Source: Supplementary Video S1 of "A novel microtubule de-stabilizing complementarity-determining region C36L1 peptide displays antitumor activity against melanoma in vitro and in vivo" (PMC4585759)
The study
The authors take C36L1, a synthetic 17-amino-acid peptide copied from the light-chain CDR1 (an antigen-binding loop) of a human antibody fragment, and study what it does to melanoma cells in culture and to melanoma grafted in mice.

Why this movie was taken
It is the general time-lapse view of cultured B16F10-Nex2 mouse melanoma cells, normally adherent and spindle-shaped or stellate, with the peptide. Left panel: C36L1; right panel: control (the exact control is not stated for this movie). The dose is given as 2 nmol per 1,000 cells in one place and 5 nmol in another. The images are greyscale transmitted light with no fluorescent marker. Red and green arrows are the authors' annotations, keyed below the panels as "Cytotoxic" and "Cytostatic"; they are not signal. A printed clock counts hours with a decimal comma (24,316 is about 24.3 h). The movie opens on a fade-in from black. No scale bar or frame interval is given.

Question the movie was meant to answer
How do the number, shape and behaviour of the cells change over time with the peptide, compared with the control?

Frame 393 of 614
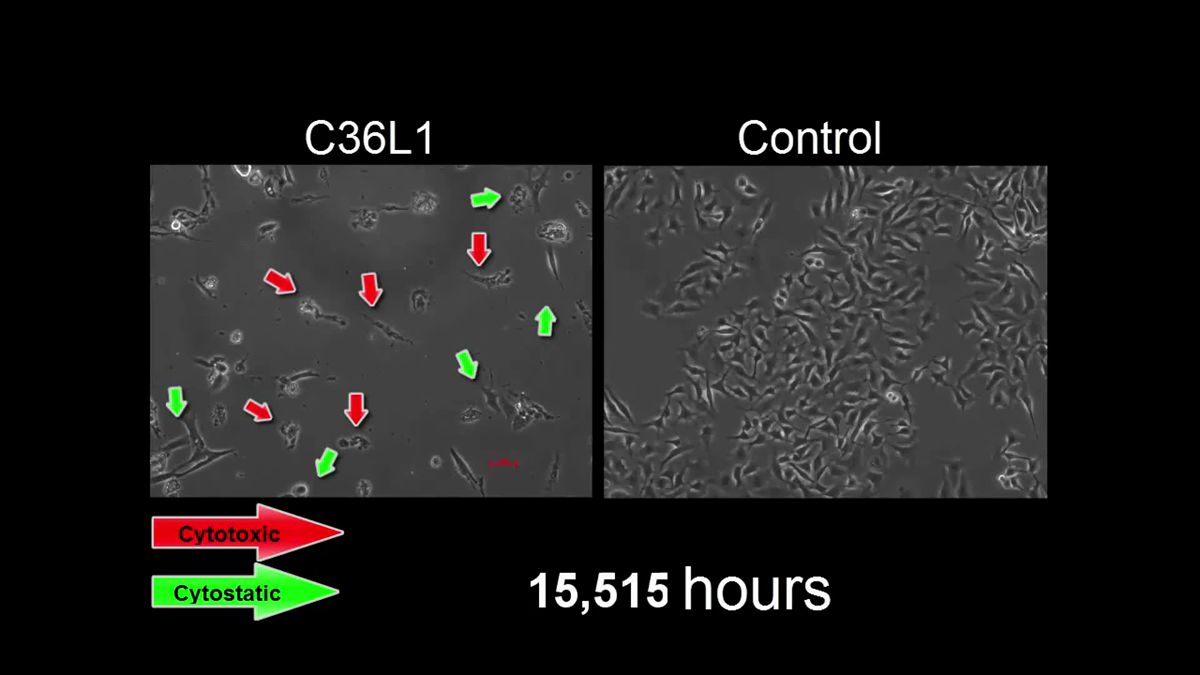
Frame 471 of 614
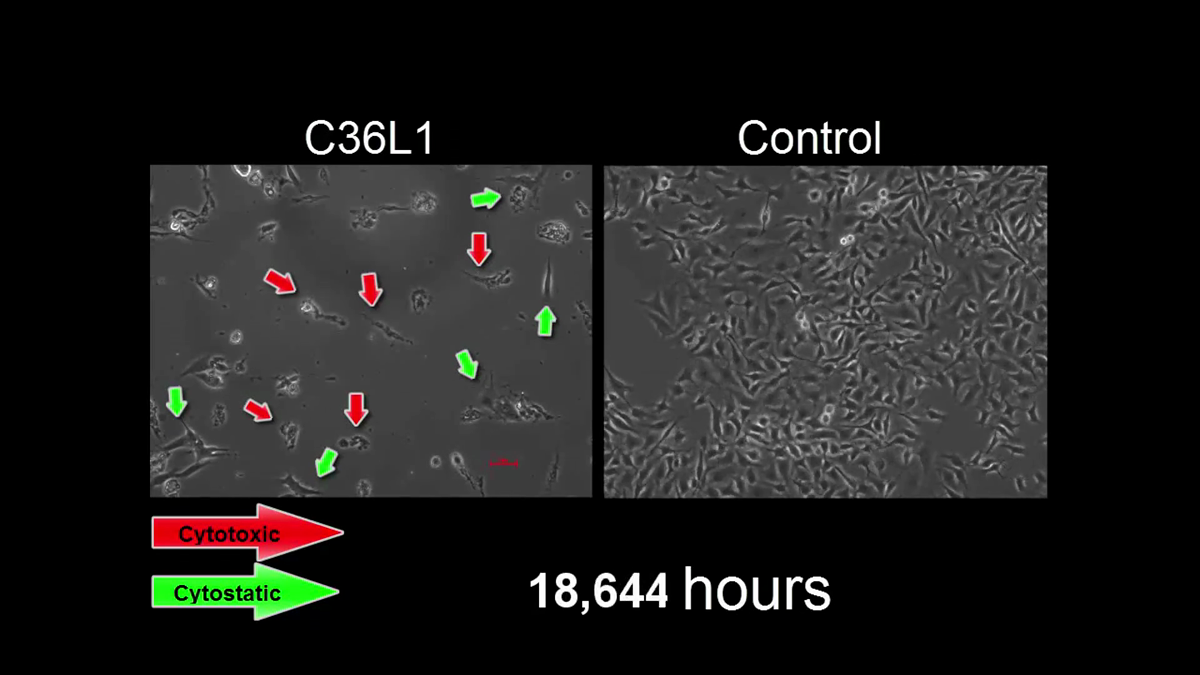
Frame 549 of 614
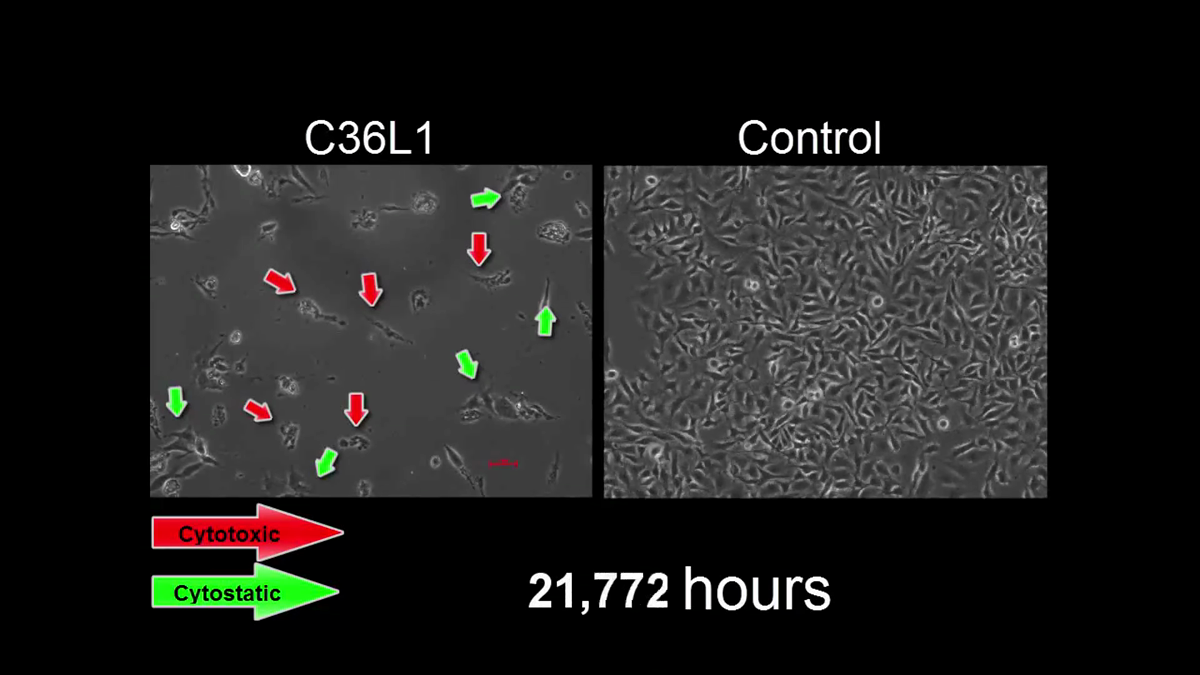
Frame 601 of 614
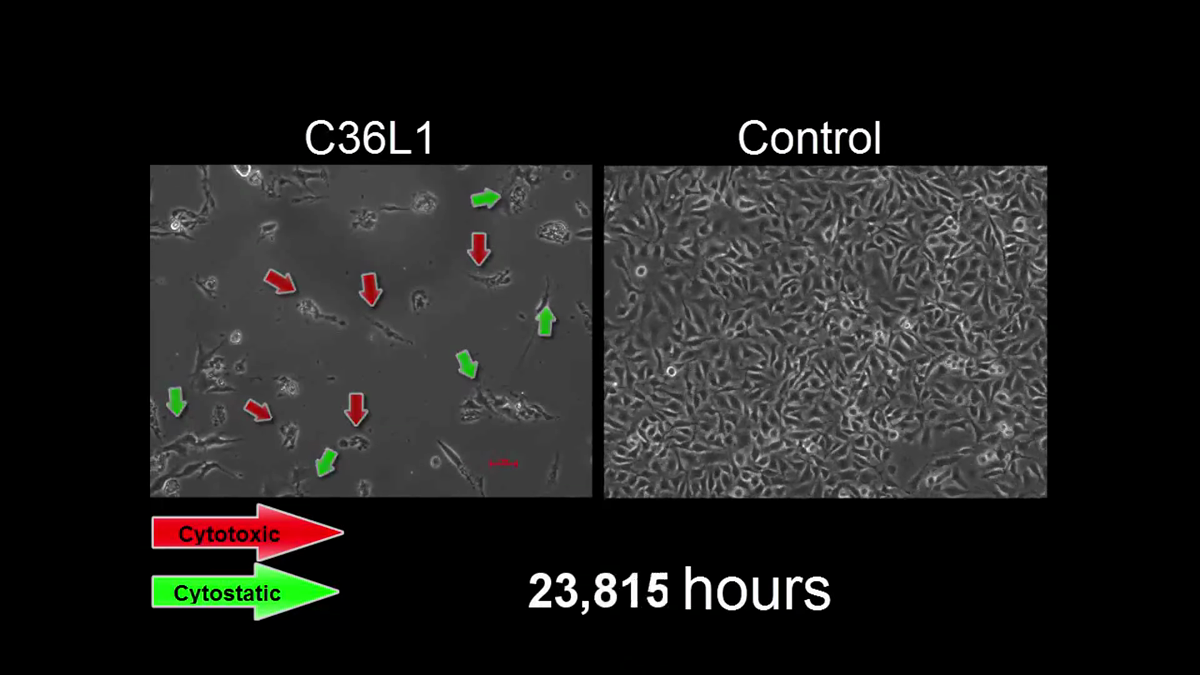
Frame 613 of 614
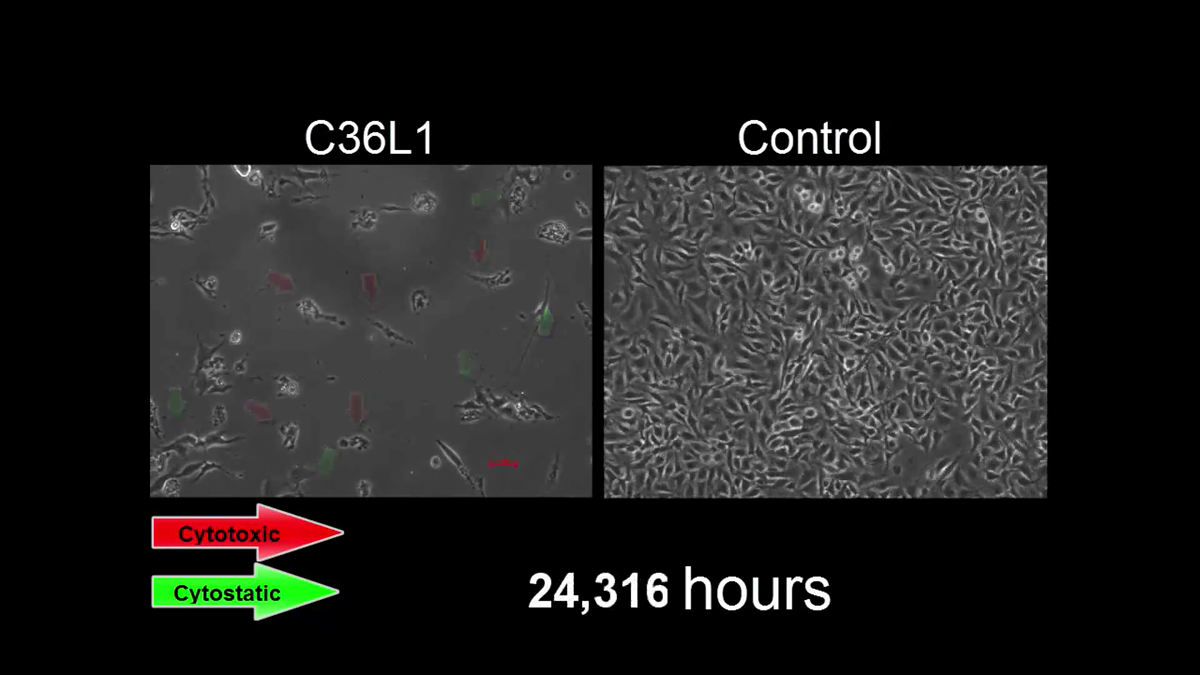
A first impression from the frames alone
Possible regressed cleavage after nearly three hours of rounding. The notes follow a spindle that rounds at 18.6 h, shows two lobes at about 19.1-19.3 h, becomes one round body again and lengthens into one spindle by 21.8 h. Controls round, cleave and flatten in well under an hour. Cytokinesis failure would leave a live binucleate or tetraploid cell, so a survivor labelled non-dividing might still be cycling its DNA. Reported microtubule depolymerisation by C36L1 (PMC6355703) makes this plausible, but no marker here shows a spindle or nuclei.

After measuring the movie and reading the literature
Drug-treated cell briefly looks two-lobed, stays single
One melanoma cell that survived the peptide drew itself into a ball, looked two-lobed for about 10-20 minutes, became a single ball again and stretched back into what looks like one cell; whether this was a failed division or just squeezing and bulging cannot be told from this movie.

The cause cannot be tested in this movie: nuclei, spindle and membranes are unmarked, and the other four movies hold no late survivor (0 of 4 informative). What follows separates what is seen from what is inferred.

Seen, in 1 treated cell: a spindle-shaped survivor shortens slowly from about 18.3 h, snaps off a beaded strand at about 19.0 h, turns into a bright ball, shows two lobes for roughly 10-20 minutes, becomes one ball again and lengthens into one spindle by 21.8 h. No second cell is visible to the end of the movie. 'Nearly three hours' describes the whole shortened period; bright rounding lasts about 1.8 h, against a control median of 24 minutes over 128 tracks. At least one control track was longer, but it proved to be merged neighbours.

Inferred: whether the lobes were a furrow. About 7 control divisions looked at all gave two lobes within about 5-25 minutes of rounding. The target differs: it contracts gradually first, and its lobes are unequal, one being absorbed as a bright spot. That resembles a bleb. Against this, the lobes come as soon after rounding as in controls, the ring is as bright, control divisions can look irregular too, and the lineage had divided about 17 h earlier, so a second mitosis is plausible.

A trap became clear on tracing cells further. One control cell formed a clear dumbbell, then looked like one teardrop, and showed a dividing line only about 4 h later. In the target's own lineage, a seemingly single body at about 9-10 h resolved into a live spindle and beaded remains, probably a dead sister. So looking like one cell does not prove failed cytokinesis here. The target shows no seam for 5 h, only about an hour longer than that control.

Two other treated cells stayed rounded for about 3 h or more, but one flattened as two parts and the other is ambiguous; neither repeats the target's course. The paper's G2/M rise favours troubled mitosis and its raised RhoA favours contraction, both from bulk assays at other doses.

My estimates: contraction 40%, regressed cleavage 30%, overlapping sisters 15%, slippage 12%, artefact 3%. The passages and figures opened (1, 4, 6) do not mention the event. Furrow regression is well known (PMC11090133), and PMC6355703 concerns another peptide. This is one ambiguous cell; histone and membrane reporters, or DNA content in 24 h survivors, would decide.

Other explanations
1. Abortive cytokinesis with furrow regression, about 30%. For: rounding-to-lobe delay, brightness, 17 h since the last division, one body afterwards, microtubule drug. Against: shallow unequal lobes, slow pre-shortening, no nuclei or spindle visible. Final area is about 10% larger than before, which neither supports nor excludes a tetraploid.
2. Completed division with overlapping sisters that look like one, about 15%. For: of about 7 control divisions looked at, 1 unmistakable dumbbell (frames 33-37) looks like one teardrop by 55-69 and shows a dividing line only at 133-145, about 4 h later. In the target's own lineage an apparently single body at 201-249 resolves at 259-263 into a live spindle and beaded remains. Against: no seam or second tip for 5 h, but that is only about 1 h longer than the control case.
3. Mitotic delay and slippage with blebs, no furrow, about 12%. For: long rounding; G2/M accumulation in the paper. Against: bright rounding only 1.8 h and lobes come at the start.
4. Image artefact (blend, duplicate or splice), about 3%. Against: debris beside it is unchanged and the lobe has a smooth sequel.

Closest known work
Nearest opened: PMC11090133 (passages). Human hepatocytes furrow, regress late and become binucleate, filmed with tubulin and membrane markers. Same kind of event as rival 1; different cell and cause, and it has the proof lacking here. What would be left as new is only the setting: a possible instance in one C36L1 survivor.
PMC4585759 (source, passages opened): same cells and drug, G2/M accumulation, microtubule loss, raised RhoA; no single-cell division fate found.
PMC6355703 (passages opened): about a different peptide, Rb44; it cites C36L1's microtubule effect from the 2015 paper, so the first reader's citation is secondary. G2/M rise and inferred mitotic catastrophe; no furrow regression in passages read.
PMC5412395 (search abstract only, not opened): cytokinesis failure and binucleation under v-Src.
PMC3522013 and PMC7399486 (search abstracts only, not opened): vincristine or microtubule disassembly acting through GEF-H1/RhoA.

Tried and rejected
- Fixed contrast segmentation joined the cell to the strand; length was remeasured above the junction.
- Brightness census of the treated field was dominated by debris and dead cells; not used as a rate.
- Control track durations may break when sisters separate and merge in crowds; a rough comparison only.
- The bottom-margin treated cell at 369-431 looked like a second regressed cleavage, but two bodies may be present from the start and the edge cuts it off; not counted.
- The control teardrop at 41-69 looked like regression but later shows a dividing line; it now supports the overlap rival.
- Long rounding in two other treated cells was first used to support contraction; dropped as support because their outcomes are not clean.
- Searches for B16 or low-dose drug furrow regression returned no close melanoma match.

